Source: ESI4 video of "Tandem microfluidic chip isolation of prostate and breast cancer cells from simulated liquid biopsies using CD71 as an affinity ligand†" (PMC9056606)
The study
The authors spike human cancer cell lines (prostate PC-3 or breast MDA-MB-231) into blood and pass it through PDMS chips on glass, with herringbone-patterned channels coated with anti-CD71 antibody, to test capture of the cancer cells.

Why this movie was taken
It is part of the description of the 5-channel herringbone chip (five parallel 1 cm capture channels, 1000 µm wide), in which cell motion was compared for the two flow directions. Here flow is probably reversed (outlet to inlet). Single greyscale view on an epifluorescence microscope; the field differs between first and last frames. Cancer cells were stained with MitoTracker Green and blood cells with propidium iodide; which cell line and stain are shown is not stated. Frame interval and scale bar are not given.

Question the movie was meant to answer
How are moving cells distributed across the channel for this direction of flow?

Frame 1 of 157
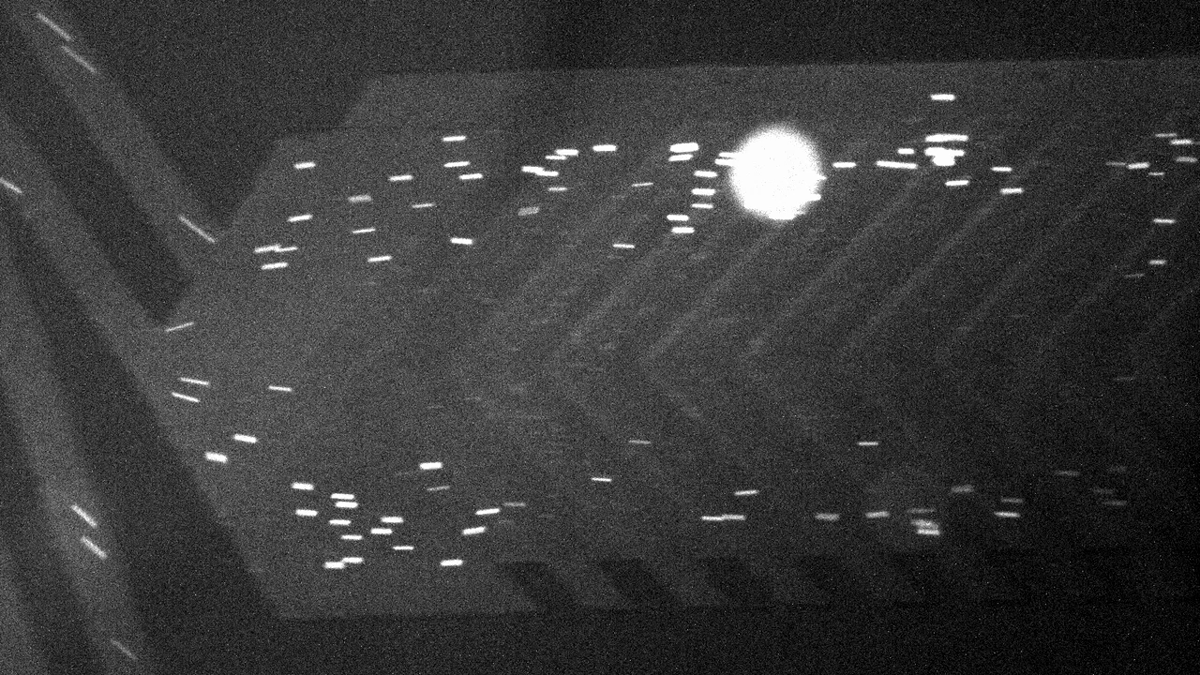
Fluorescently labelled cells are being carried through one capture channel of the chip, where it meets the branching channels that connect the parallel lanes. The cells are probably MitoTracker-stained cancer cells, though propidium iodide-stained blood cells cannot be excluded. CD71, the transferrin receptor, brings iron into cells and is often abundant on proliferating cancer cells; anti-CD71 on the channel surface should hold a cell if contact lasts long enough for bonds to form. In other herringbone devices, grooves drive transverse, counter-rotating flows that bring suspended cells to the walls. The movie tests how reversing flow, if this is the reversed run, changes where cells travel and so which surfaces they can meet.

Cells in the narrow branches are clearly in transit, since their streaks follow the branches' oblique course. Inside the lane, the streaks along the channel could equally come from the field shifting during the exposure, so this frame cannot separate moving cells from held ones or give a direction. The lane's cells already occupy two bands, one toward each side wall, while the midline over the chevron tips is nearly empty apart from faint streaks and a few cells near the junction. That fits groove-driven sorting, although uneven delivery from the branches could contribute. The large, unstreaked, saturated disc is possibly a stationary cell clump or stained debris.

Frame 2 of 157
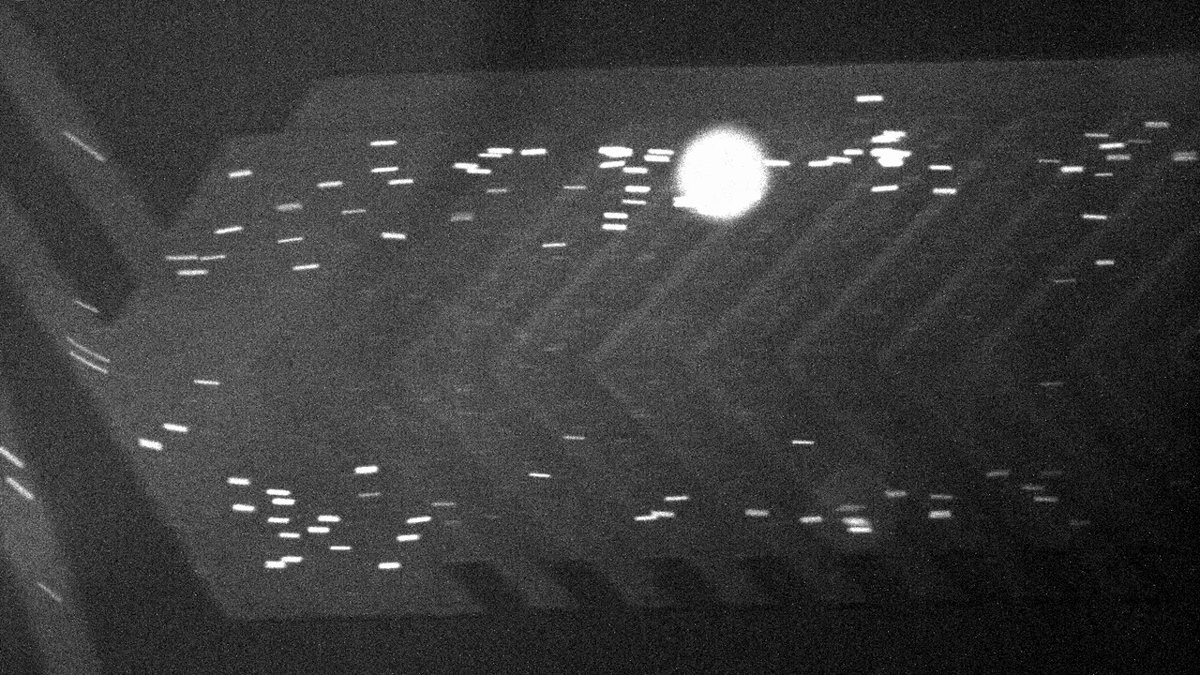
The fluid is carrying the cells out of the capture lane and into the connecting branches. The field itself shifted, but measured against the chevrons and walls, most cells advanced toward the junction. Cells from both bands bend inward there, and those entering the narrower branches travel farther, as expected where the same fluid passes through a smaller cross-section. This weakens the earlier suggestion that these branches feed the bands: here they lie downstream, although delivery at the far end could still matter.

Neighbouring cells keep nearly the same arrangement and stay in their side bands, so little cross-channel mixing occurs over this interval. The large disc stays fixed relative to the grooves, while a pair of cells emerges from its downstream edge. It is probably a stuck clump or debris, and says nothing about CD71 binding. One cell far upstream barely advances, but two frames cannot separate slowing from capture. Streak length alone is poor evidence of transit, since field movement probably contributes.

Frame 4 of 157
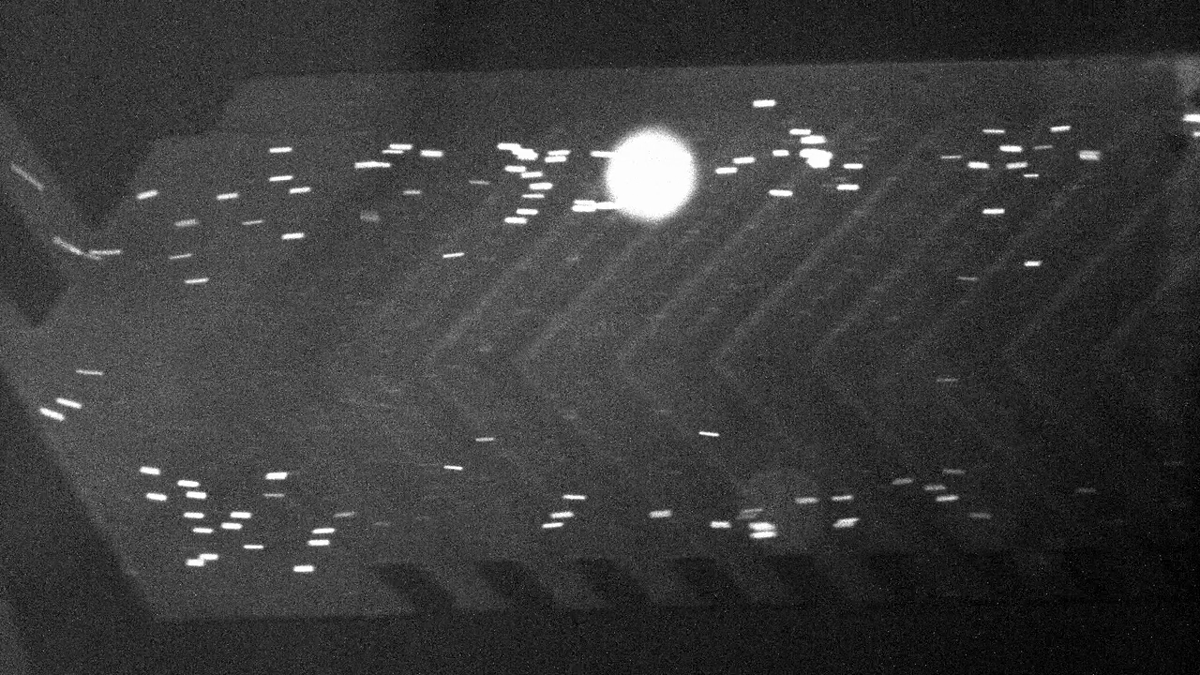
A few cells are now held, or nearly held, while the surrounding stream carries others past them. In the upper side band, a compact cluster and a single cell just upstream of the large disc keep their positions relative to the grooves, as neighbours slide downstream. The slow cell farther upstream also stays put, which strengthens the case for arrest. Anti-CD71 capture would produce this, but so could nonspecific adhesion or lodging against a groove; neither the bond nor the cell type is visible.

Moving cells remain in the two side bands and advance by different amounts, probably because they ride at different depths and distances from the walls in laminar flow. At the junction, cells follow curved paths around the wall corner into a branch. Others disappear at the disc's upstream edge and reappear downstream, so the pair noted earlier was probably passing through its glare rather than detaching from a clump.

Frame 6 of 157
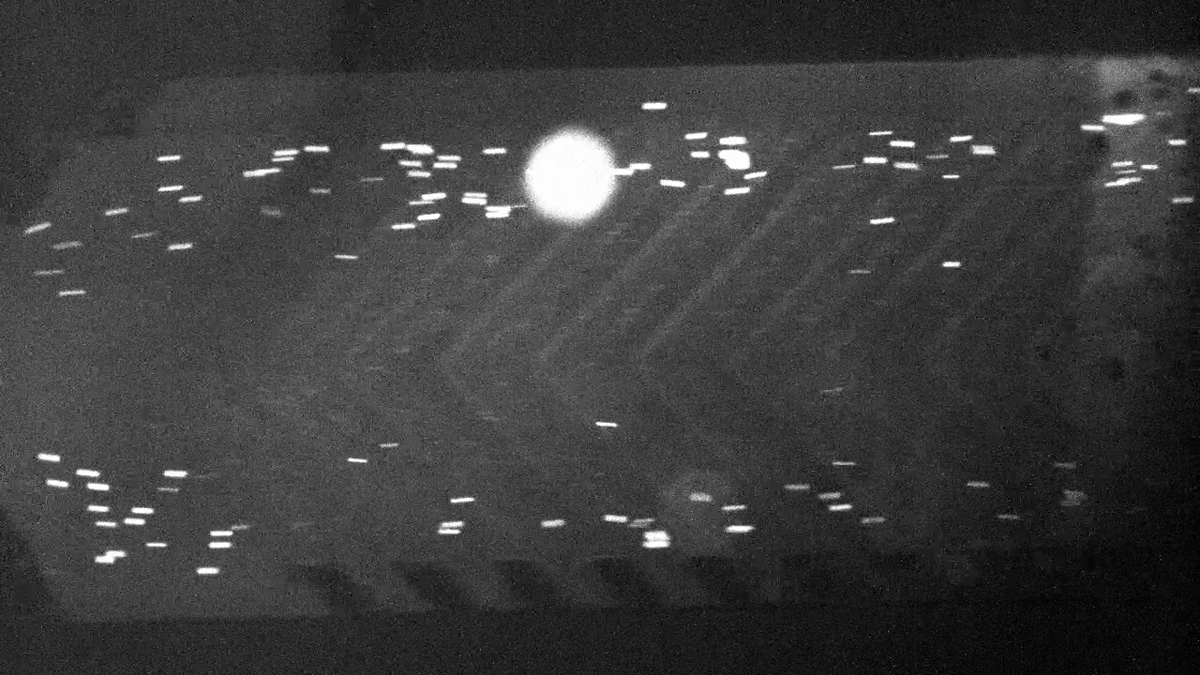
The flow is moving cells sideways as well as forward, so cells within one band are taking different crossing paths. Measured against the grooves, most advance toward the junction at similar speeds. In the upper band, one cell just upstream of the disc slides steadily toward the side wall while a neighbour slides toward the midline. Lower-band cells also split, some nearing the wall and one well inside it heading for the midline. Opposite drift side by side is what a groove-driven, helical flow would produce if the cells ride at different depths, though depth is not resolved here. This refines my earlier claim of little cross-channel mixing: the bands persist, yet cells within them are being shuffled, which should vary their contact with the antibody-coated surface.

The compact cluster, the single cell beside it and the slow cell farther upstream still keep their places on the grooves, strengthening the case for arrest. Another cell, near the upstream wall, also holds still. What anchors them remains unknown.

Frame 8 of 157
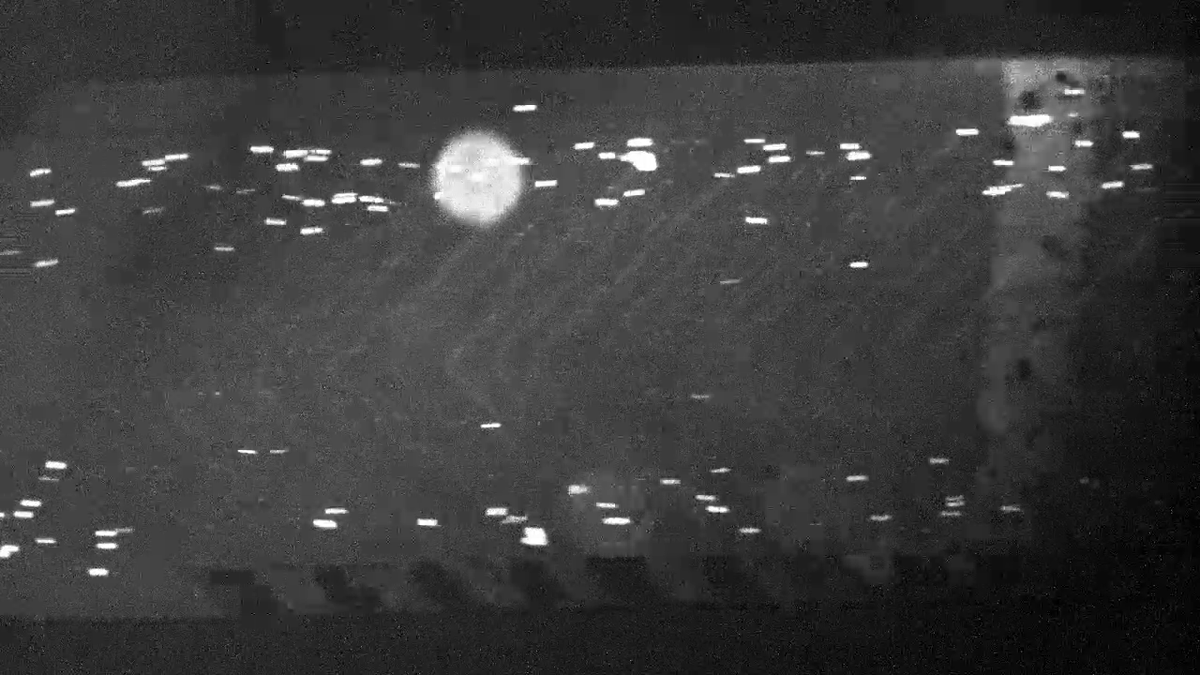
The chip is still sorting moving cells from held ones while the flow keeps shuffling them sideways. Against the grooves, the compact cluster, its neighbouring cell and the few farther upstream have not moved, even as a cell that started level with the neighbour slid past it toward the junction. Every arrested cell I can follow lies on the disc's side of the channel; the tight group in the opposite band keeps travelling. That could reflect local adhesion or depth, and does not identify CD71 binding.

Sideways drift continues in both directions: several cells near the cluster move toward the midline, while two inside the opposite band converge until they are level, consistent with helical flow at different depths.

With the disc less saturated, spots show within it, and a cell enters its upstream edge without swerving. The disc is therefore probably not a full-depth obstacle, but may be out-of-focus debris, a correction to my stuck-clump reading.

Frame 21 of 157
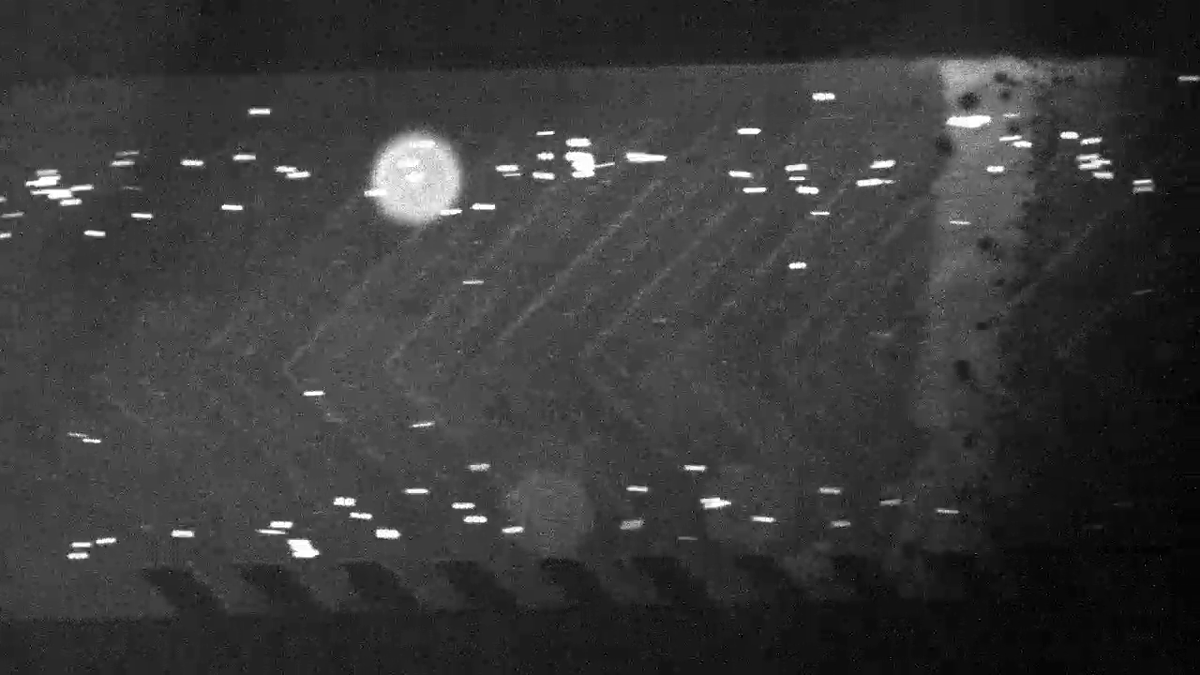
The flow is steering cells along repeatable sideways paths as it carries them downstream. On the side opposite the disc, an inner cell dips slightly toward its side wall, then turns inward and ends beside a chevron tip. A second cell, travelling nearly twice as fast, drifts toward that wall and reaches almost the same position on the grooves where the first began. Steering set by local groove geometry would explain the shared position, with different depths probably explaining the speeds. Even so, both side bands persist around a sparse midline, so occasional crossings do not empty them.

The compact cluster and its neighbour remain fixed as cells slide past, with no clear new arrest. The tight group in the opposite band keeps moving downstream and edges toward its wall, so closeness to a wall alone does not ensure capture.

Held cells streak too when the field shifts, so displacement against the grooves is the valid measure of transit.

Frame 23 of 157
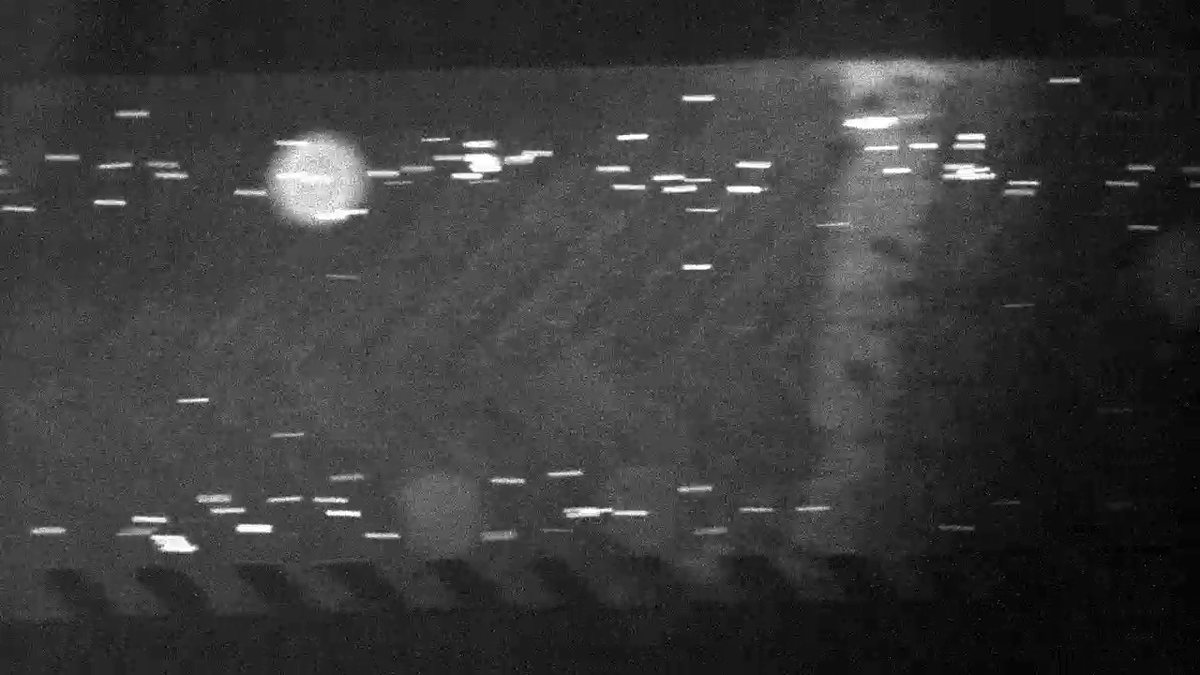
The flow is sweeping cells off the midline toward the side bands, which may explain why the middle stays sparse. Measured against the grooves, the innermost cells on the side opposite the disc drift toward their own wall as they move downstream, and an inner cell on the disc's side drifts slightly toward its wall. Other cells within the bands drift inward over the same stretch, so the bands are probably kept up by two circulations, one in each half of the channel, with outward flow at one depth and inward return at another. That adds to frame 21, where an inner cell turned toward the midline.

The compact cluster stays fixed. So does a lone cell farther upstream, well inside the disc-side band, showing that retention is not confined to the crowded band. The opposite band's tight group keeps travelling, and I see no held cell there. The anchor remains unidentified.

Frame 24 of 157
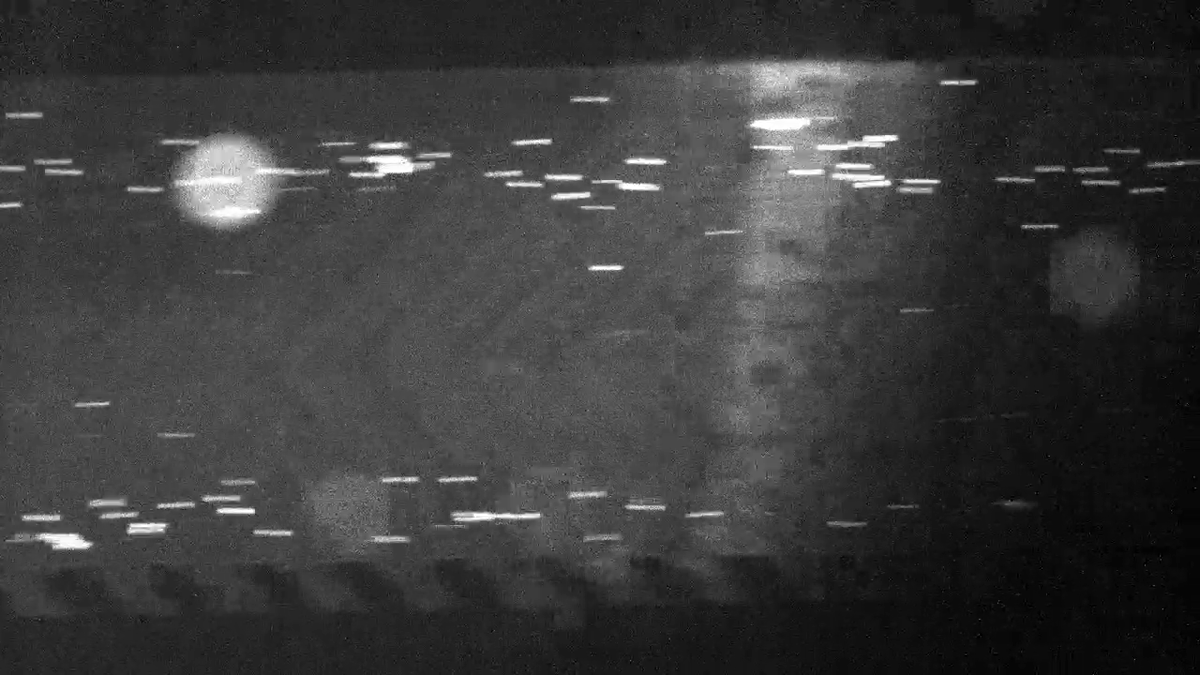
The two bands are being carried along differently: on the side opposite the disc, every cell I can follow travels together, while the disc-side band is a mixture of held and moving cells. The compact cluster and the lone inner cell keep their places on the grooves. So does a bright cell or clump farther upstream, probably along with three nearby cells that other cells slip past. These cells were already in place, so the movie again shows retention rather than a capture event, with CD71 binding only one possible anchor.

Near the midline on the disc side, two moving upstream cells drift inward, whereas one beside the disc drifts toward its wall. Frame 23's sweep off the midline was therefore too general: inner cells go both ways. Depth or position over a groove probably sets the direction. The sparse midline may instead mean that few cells complete a crossing, or that few were delivered there from upstream.

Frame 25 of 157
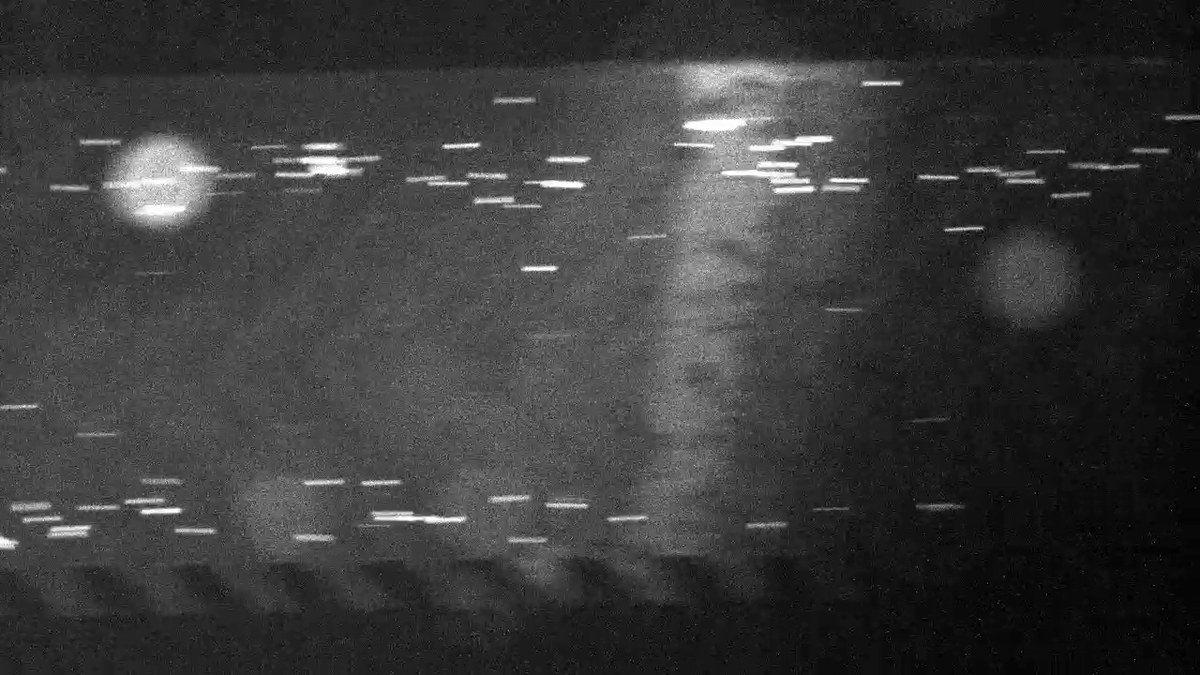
The flow continues to carry loose cells past held ones, with no clear new arrest. The compact cluster, the bright clump farther upstream and the lone inner cell keep their places on the grooves, while most others move toward the junction by only about a tenth of the groove spacing. One moving cell closes on the cluster's upstream edge while drifting toward the midline. The cluster could slow or hold it, but the cell may equally pass at another depth.

Both bands remain, and the tight group in the opposite band is leaving the field. Among the few cells between the bands, a dim one level with the disc advances about twice as far as another farther upstream. The faster cell probably rides nearer mid-depth, where laminar flow is quickest, and the slower one nearer the floor or roof. So a midline position alone does not mean fast transit or no surface contact.

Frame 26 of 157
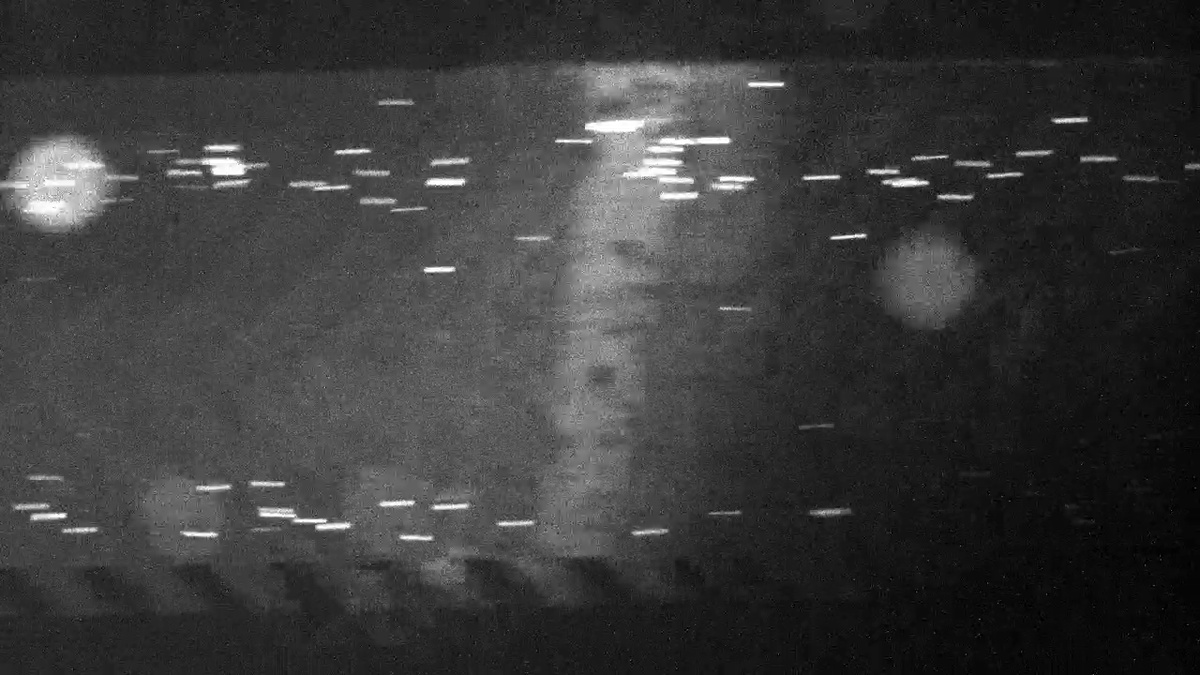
The flow is carrying loose cells around held ones, and proximity to a held cell does not ensure arrest. A moving cell clears the midline-facing edge of the compact cluster, probably the one seen closing on it in frame 25, although brief detachment cannot be excluded where signals overlap. The next cell behind also advances and drifts inward. Beside the bright clump upstream, the three held neighbours keep their places on the grooves while another cell among them slips downstream.

The lone inner cell also stays fixed, and I see no clear new arrest. In the opposite band, several cells drift toward their side wall, including an innermost one, while two nearest the wall edge slightly inward. On the disc side, one inner cell drifts distinctly toward the midline. These mixed directions still fit circulation at different depths, with both bands preserved.

